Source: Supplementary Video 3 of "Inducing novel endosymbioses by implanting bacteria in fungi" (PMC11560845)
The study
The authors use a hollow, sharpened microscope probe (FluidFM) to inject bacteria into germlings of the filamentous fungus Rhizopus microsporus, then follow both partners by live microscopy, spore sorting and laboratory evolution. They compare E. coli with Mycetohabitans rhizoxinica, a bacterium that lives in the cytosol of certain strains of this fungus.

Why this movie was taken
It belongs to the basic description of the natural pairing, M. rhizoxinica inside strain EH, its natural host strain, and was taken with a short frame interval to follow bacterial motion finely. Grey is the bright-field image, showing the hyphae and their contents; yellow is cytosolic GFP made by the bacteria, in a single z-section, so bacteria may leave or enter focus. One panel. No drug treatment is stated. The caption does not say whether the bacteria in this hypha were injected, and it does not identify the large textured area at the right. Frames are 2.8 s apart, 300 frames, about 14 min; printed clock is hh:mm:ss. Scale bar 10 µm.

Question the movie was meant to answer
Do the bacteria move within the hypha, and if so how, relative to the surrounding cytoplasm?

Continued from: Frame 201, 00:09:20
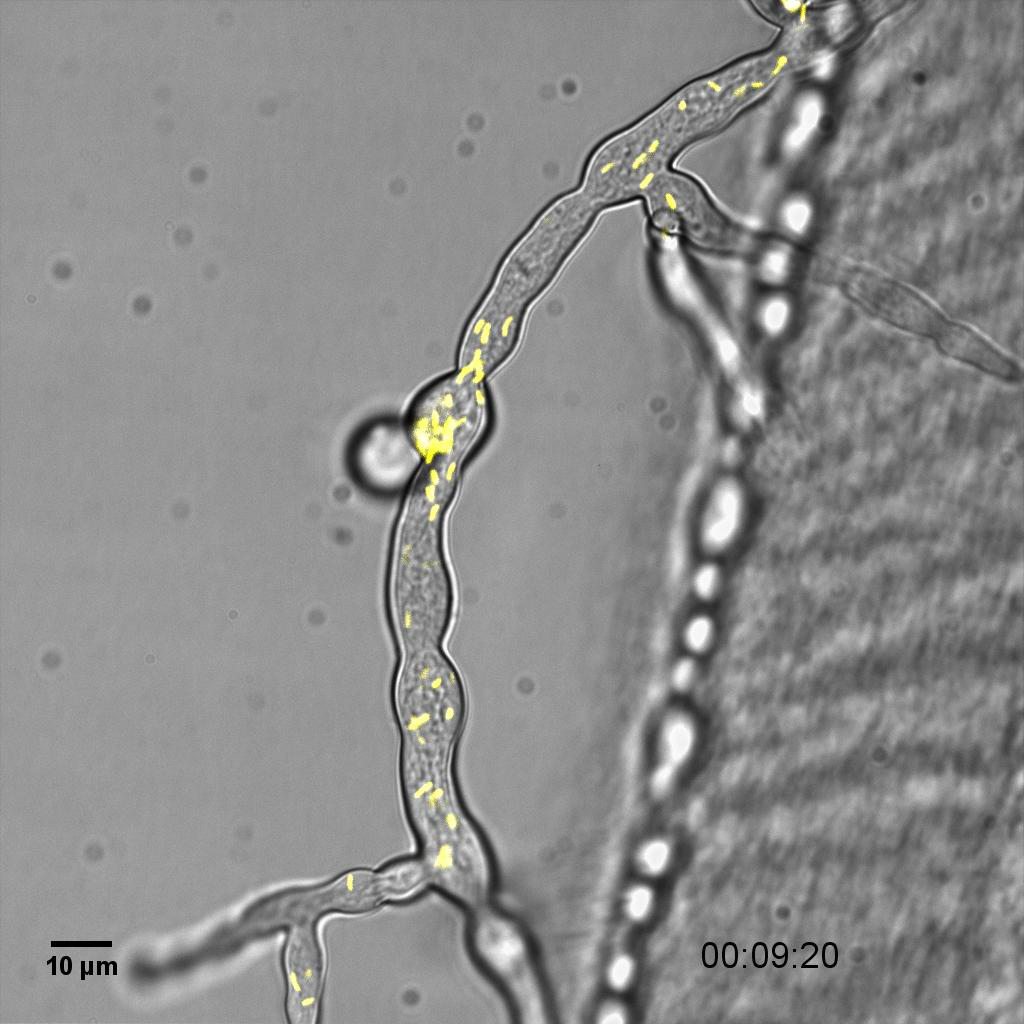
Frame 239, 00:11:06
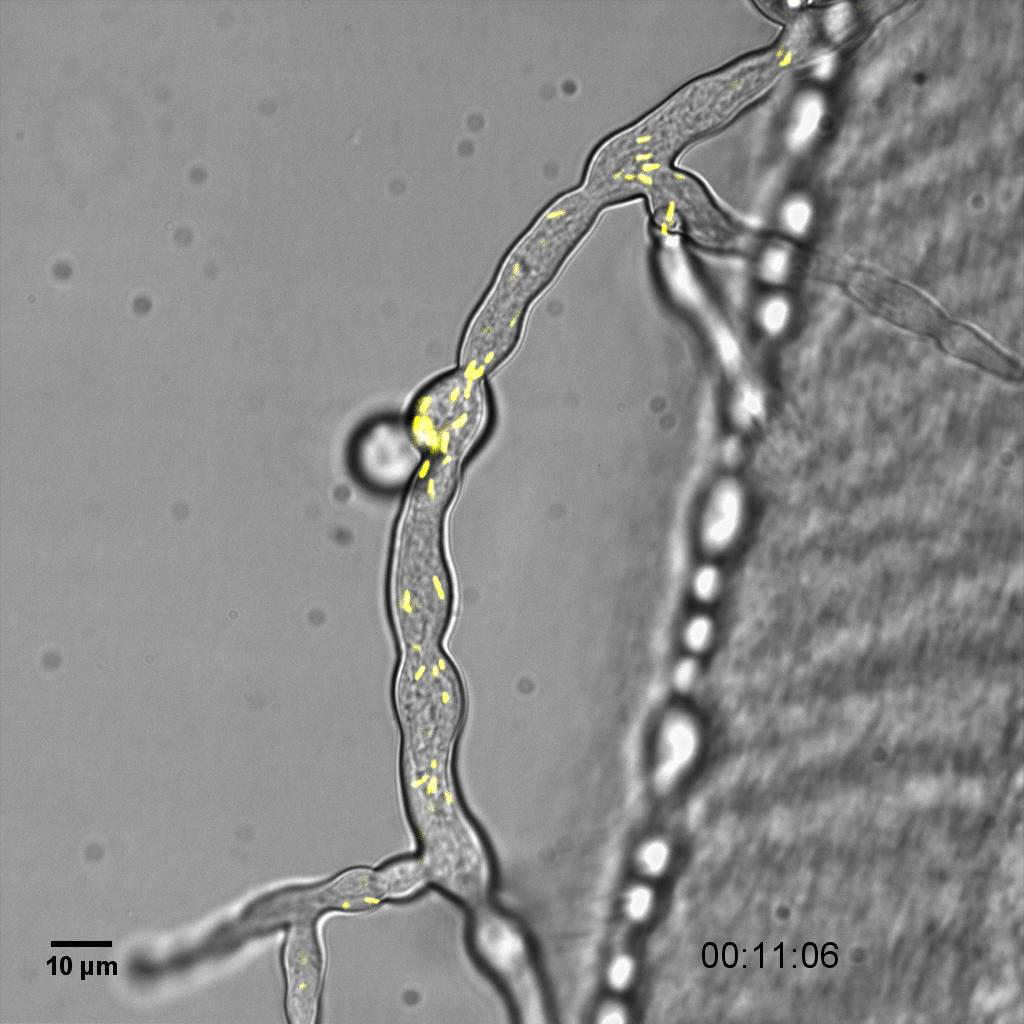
The swelling keeps exchanging *M. rhizoxinica* with the trunk toward the side branch, and rods are now spread along this stretch, where earlier outward runs partly fell back. The farthest clear rods lie about 9–11 µm beyond the upper neck at 09:20 and 15–18 µm at 09:56. One then creeps outward to about 23 µm by 10:27, below 0.2 µm/s, while other rods flash up near 28 µm for an image or two, passing quickly or crossing the focal plane. Afterwards the spread rods shift back and forth by a few micrometres, with short jumps in both directions. The granules stay in place throughout, so this alternation suits motor-driven runs with pauses better than intermittent flow.

The upper neck thins to one or two rods by 10:13–10:30 and refills by 10:49. The lower exit also empties and refills, so leakage at both ends is pulsed. The swelling's cluster loosens, then regroups along one side, supporting retention there.

Rods collect at the side-branch base while the upper hypha and the trunk just above the lower fork lose visible cells, through movement or focus. The host stays still. The side-branch tip reaches the edge of the view, so its growth can no longer be judged.

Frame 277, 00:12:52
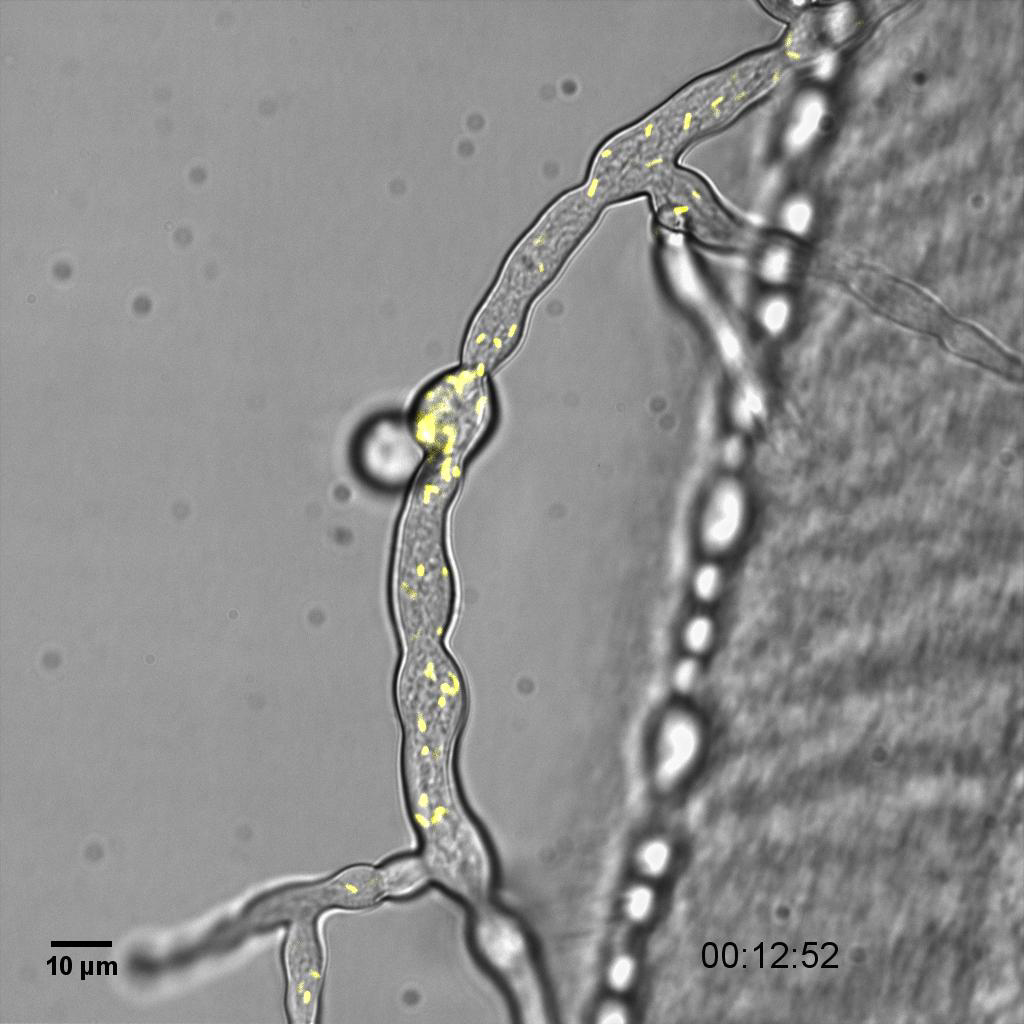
The fungus redistributes *M. rhizoxinica* in pulses, with bacteria now spreading beyond the side-branch junction. The junction group stays together until about 11:23 and scatters by 11:42. Rods then appear both in the upper hypha and in the trunk just below the junction, and by 12:52 they are strung along the upper hypha. If they came from this group, it was pulled apart in both directions, while the granules there stay in place. Motor transport fits this better than eddies; focus may also reveal some cells.

The trunk between swelling and junction gains rods by 11:42. About 11:48–11:54 one moves toward the swelling, whereas between 12:27 and 12:52 another creeps about 4 µm outward through the constriction at the junction. By 12:36 the middle stretch is nearly empty, except for a faint rod that has stayed beside the darker patch since about 12:16, perhaps tethered. Rods pack the upper neck at 12:16–12:36, then lie loose about 5–9 µm beyond it by 12:52. The lower exit also empties and refills, while the swelling stays crowded.

Near the lower fork, a group ends about 5 µm closer to it. The host stays still, and the side-branch tip lies at the edge of the view, so growth cannot be judged.

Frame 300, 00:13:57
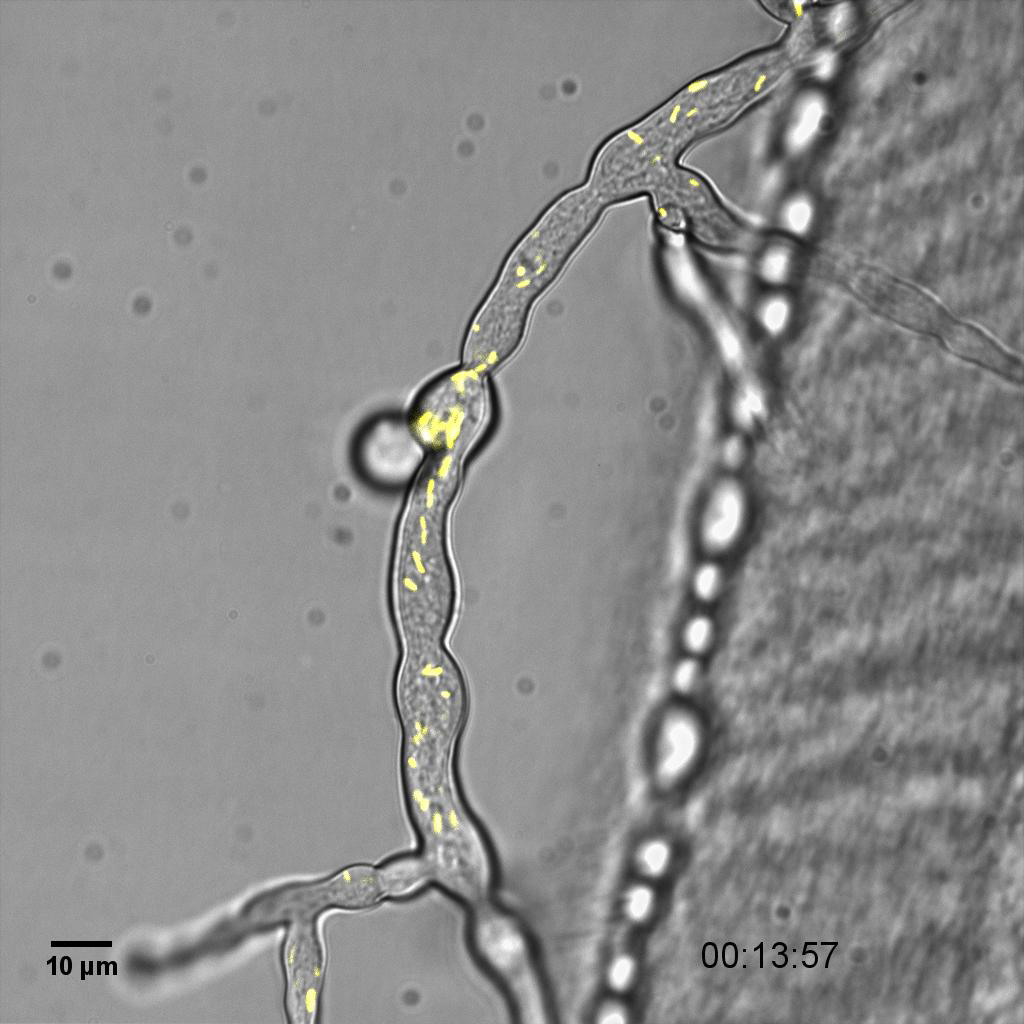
The swelling ends the movie still exchanging *M. rhizoxinica* with the trunk on both sides, while keeping most of its cluster. Until 13:46 only a few rods lie just outside the lower exit, separated by a gap from a small group farther down. By 13:57 rods form a single file reaching about 20 µm below the swelling, mostly aligned with the tube. Rods carried along parallel cytoskeletal tracks, plus partial return of that distant group, would explain this.

Above the swelling, rods crowd the neck without a lasting outward stream. Midway along that trunk one or two faint rods stay beside the darker patch. They are joined when a rod from the junction side runs inward, from about 33 µm at 13:29 to about 23 µm by 13:35, some 2 µm/s or faster at first; several then stay nearby. Lower-fork bacteria mainly rearrange.

Overall, bacteria move relative to the wall, to one another and to the granular cytoplasm, in brief, reversible runs in both directions. The granules do not stream, so bulk flow, uniform or in lanes, cannot explain these runs. Transport by fungal motors is the best explanation, though no motor or track is seen here.

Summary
The hypha of *R. microsporus* carries *M. rhizoxinica* as separate rods in a cytoplasm that seems continuous along trunk and branches. A round swelling, possibly the original spore body, acts as a leaky store: its cluster tightens by 01:46, loosens and regroups, and occupies about as much area at the end as at the start. In the trunk around it, most rods rest, creep or turn, while single cells make short, reversible runs. A long rod leaves the upper neck at 02:23–02:31, at about 2 µm/s. Another passes it at 03:44–03:52, covering nearly 20 µm at 2.4 µm/s, and apparently returns by 04:00. At 06:48–07:03 two rods run past each other in opposite directions. The granules nearby do not stream during any of these runs. The host is carried sideways, one way, by some 45 µm at the side branch from about 02:39 to just after 04:00, then stays still, and the shuttling continues. Both exits exchange rods in pulses to the end, with a single file down the lower trunk at 13:57. Such traffic could spread symbionts through the mycelium without visible branch growth. Focus changes leave some cell identities uncertain.

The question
Bacteria do move within the hypha, and they move relative to the surrounding cytoplasm. Runs reach about 1–2.5 µm/s, toward and away from the swelling, whereas granules in the same trunk shift by less than about 0.3 µm between images and, over some 20 s, typically by less than 0.7 µm. Neither one stream nor a fast lane of flow is seen. Slow creep of a few micrometres per minute could include some drift. Fast, intermittent, reversible runs beside resting neighbours fit attachment to fungal motors best. The movie shows no motor, but other work agrees: the caption of the companion EH movie reports bacteria moving both ways, faster than bulk flow, and in the authors' dynein-inhibitor movie bacteria hold their places more firmly during ciliobrevin D, with no such change in its solvent control. Swimming is not formally excluded; twitching is unlikely, since the pili lack the motor (PMC3102044). A single focal plane limits tracking.

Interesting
1. The swelling keeps a cluster on one side from 01:46 onward while rods leave and return at both ends, without net loss. Adhesion, a large organelle or a lack of tracks could hold them. I am confident of retention, not of its cause. Z-stacks with nuclear, vacuole and microtubule labels, plus photoactivated bacteria to measure residence time, would test this.

2. A long rod turns across the trunk at 03:24–03:38 with little net advance, one end against a darker patch that stays fixed to the wall; from 12:16 another rod stays beside the same patch. The patch may be an obstacle or an anchoring site. I am fairly sure of the turn, unsure of its source. Labelled microtubules, actin and organelles, filmed faster while depolymerizing each filament, would separate these.

3. Opposed runs share one stretch of trunk at 06:48–07:03. Dynein and kinesin on microtubules of mixed polarity could do this. The symbiont makes rhizoxin, which binds β-tubulin, and the host's altered tubulin resists it (PMC3128126), so a microtubule route would stay open to the toxin's own producer. I am confident of the opposed motion; the role of microtubules is a guess. Tracking bacteria with labelled microtubules, before and after a drug that still acts on this tubulin, would test it.

